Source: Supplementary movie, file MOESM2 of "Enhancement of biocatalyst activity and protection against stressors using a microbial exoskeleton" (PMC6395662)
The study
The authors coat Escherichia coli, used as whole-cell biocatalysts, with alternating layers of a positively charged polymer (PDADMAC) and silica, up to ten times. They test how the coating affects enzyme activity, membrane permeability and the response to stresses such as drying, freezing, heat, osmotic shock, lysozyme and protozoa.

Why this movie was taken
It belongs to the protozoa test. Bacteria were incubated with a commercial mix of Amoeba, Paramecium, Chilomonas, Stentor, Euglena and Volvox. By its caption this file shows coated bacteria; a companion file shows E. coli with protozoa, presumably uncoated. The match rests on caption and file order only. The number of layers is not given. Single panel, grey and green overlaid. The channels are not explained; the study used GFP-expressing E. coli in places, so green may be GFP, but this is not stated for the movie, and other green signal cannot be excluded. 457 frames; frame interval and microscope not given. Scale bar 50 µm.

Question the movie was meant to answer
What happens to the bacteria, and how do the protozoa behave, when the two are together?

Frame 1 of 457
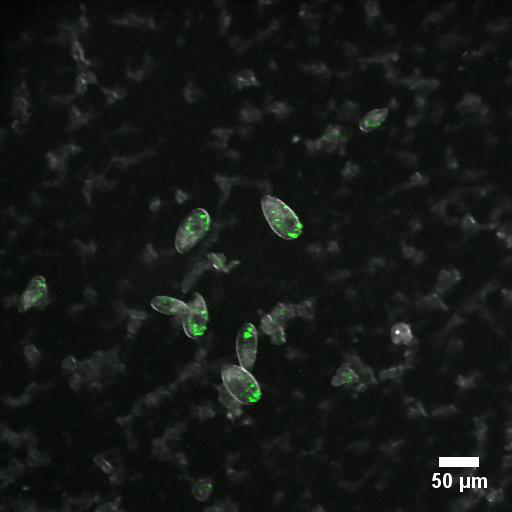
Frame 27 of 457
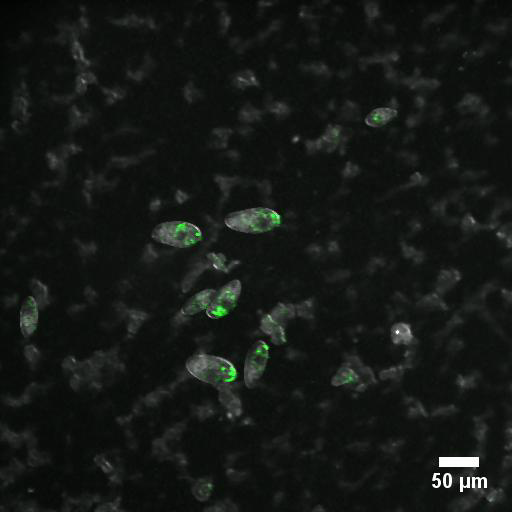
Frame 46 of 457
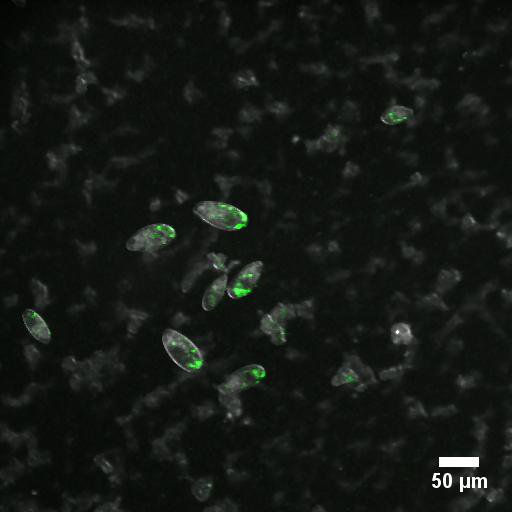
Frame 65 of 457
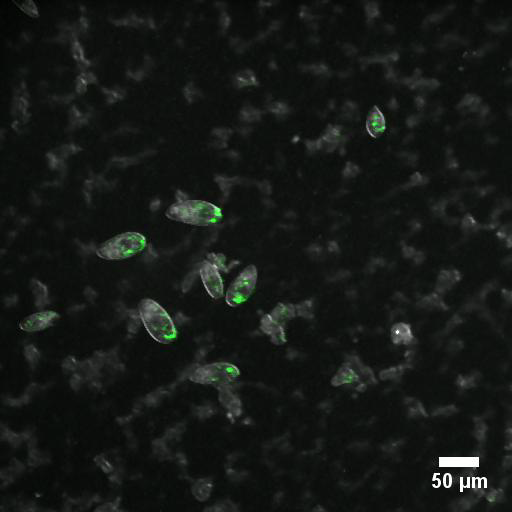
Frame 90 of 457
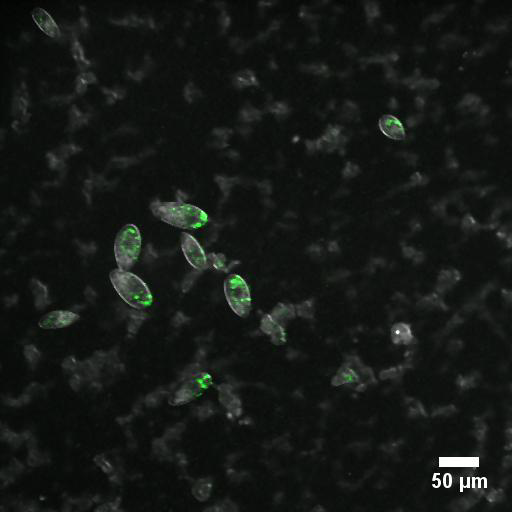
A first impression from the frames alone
Grazers captioned with coated prey carry nearly all the bright signal, the reverse of what protection predicts. The frames show discrete bright bodies inside most grazers from frame 1 and almost no free bright particles. The earlier notes report the opposite in the companion movie: about 240 free particles and almost empty grazers. If the signal is GFP bacteria, this movie looks like heavy prior ingestion, which sits badly with a coat that blocks grazing. Either the captions are swapped, timing, dose or display differ, or the coat changes where the bacteria end up, for example easier capture of aggregates or slower loss of signal after ingestion. The frames cannot choose between these.

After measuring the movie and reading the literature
"Protected" bacteria movie shows grazers full of signal
In the one movie captioned as protected, coated bacteria, about 98% of the bright green pixels lie inside swimming single-celled grazers, while in the one movie captioned as eaten bacteria about 98% lie outside them; swapped labels are a leading but untested explanation.

What would settle this cannot be run here: there is one movie per condition, no metadata, and no grazers without bacteria. What follows separates what is seen from what is guessed.

Ciliate-like grazers pack bacteria into food vacuoles, so green prey should move from the water into grazers as feeding proceeds (shown for GFP E. coli). A coat that blocks feeding should leave prey outside. The two movies show these two states under the opposite captions.

In the movie captioned as protected, grazers cover about 4% of the field and hold 98% of bright green pixels, with fewer than one free spot per frame. In the movie captioned as scavenged, grazers hold about 2%, with about 126 free spots per frame. The contrast survives every threshold tried.

The first reader's account needs narrowing. Five or six of eight or nine grazers per frame are loaded in four checked frames, and 444 of 611 detections over the movie: 354 of 356 long ones, but 55 of 212 at 45-60 um. The companion grazers are not empty either: 57 of 198 detections carry some bright green, partly free particles lying over them, and at least one grazer holds a round green body that travels with it. That body shows that ingested signal would be visible there.

The source paper measures protection by enzyme activity only: uncoated cells lost 88%, and cells with two or more layers kept over 90%. It says nothing of the movies beyond titles. Exchanging the captions would bring movies and activity into line; I give this about 45%. Evidence against it is real: coating is done on pelleted films, and it is the movie captioned as coated that contains an immobile mat, while the other has drifting particles. The mat has almost no green, so it cannot be identified, although the paper's Fig. 7 shows that films of few layers can lose GFP over five days.

Correct captions with unequal time, dose or sample form come next (30%), then green that is not GFP prey, or different grazer species (15%). A true effect of the coat on the fate of swallowed bacteria is possible (8%) and has no direct support.

Loaded ciliates with few free bacteria are already known (PMC3004959). What remains is a mismatch in this one pair of movies, which raw file names from the authors could settle.

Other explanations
1. Captions correct; dose, feeding time or sample form differ (e.g. companion early in feeding; main grazers ate loose or poorly coated cells over a dim film). About 30%. For: immobile mat in main; a companion grazer already holding a green body; Fig. 7 shows GFP of films with up to 6 layers at about 3-13% after 5 days, so a coated film can be dim. Against: uncoated films also fall to about 12% in Fig. 7; the mat has green median 0, 99th percentile 24, so it is not shown to be bacteria; protozoa exposure was overnight, not 5 days.
2. Main green is not GFP prey (algae, autofluorescence, granules), or grazer species differ. About 15%. For: the mix contains algae-bearing organisms; signal depends on grazer class (354/356 long against 55/212 at 45-60 um); Tetrahymena autofluorescence about equals one bacterium. Against: companion grazers of like length mostly lack it (54 of 75 not loaded). No bacteria-free control.
3. The coat itself moves bacteria into grazers or slows signal loss after ingestion. About 8%. For: GFP is reported unstable in acidic vacuoles. Against: no result ties the bodies to coated cells.
4. Display or segmentation artefact. About 2%. Rejected by threshold sweep and unsaturated-pixel test.

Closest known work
PMC3004959 (opened), nearest: GFP E. coli O157:H7 packed in ciliate food vacuoles within hours, none seen in surrounding water at 7 days while some remained inside protozoa; not every protozoan type ate them. Same: loaded vacuoles, depleted free prey, differences between grazer types. Differs: uncoated strain, wastewater protozoa. What is left as new: only the mismatch between the two movies and their captions.
PMC4017142 (opened): Tetrahymena fed GFP E. coli; uptake depends on dose; autofluorescence about equals one bacterium; cites loss of GFP signal in acidic vacuoles. No coating.
PMC6395662 (opened): source; activity only.
PMC8100684 and PMC8288456 (not opened; openings): engineered shells on microbes; no ciliate ingestion in the openings shown.

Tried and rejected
Display or saturation as the cause: threshold sweep and unsaturated pixels, rejected. Grazer class as the whole cause: main signal depends strongly on length, but the size-matched contrast persists on few companion cells; species could still differ. Companion grazers fully empty: rejected. My own first claim that signal belongs to larger grazers only: corrected, since 31 of 39 detections below 45 um were also loaded (some are cut by the edge, seen end-on, or split pieces) and one small grazer clearly holds green. Green in the static mat: almost none. Uptake during the main movie: free spots near zero throughout, so none can be seen. The looser segmentation of a check took companion clumps for grazers (8.7%); replaced by a check. Searches returned no study of layer-by-layer coated bacteria fed to ciliates; limited search.

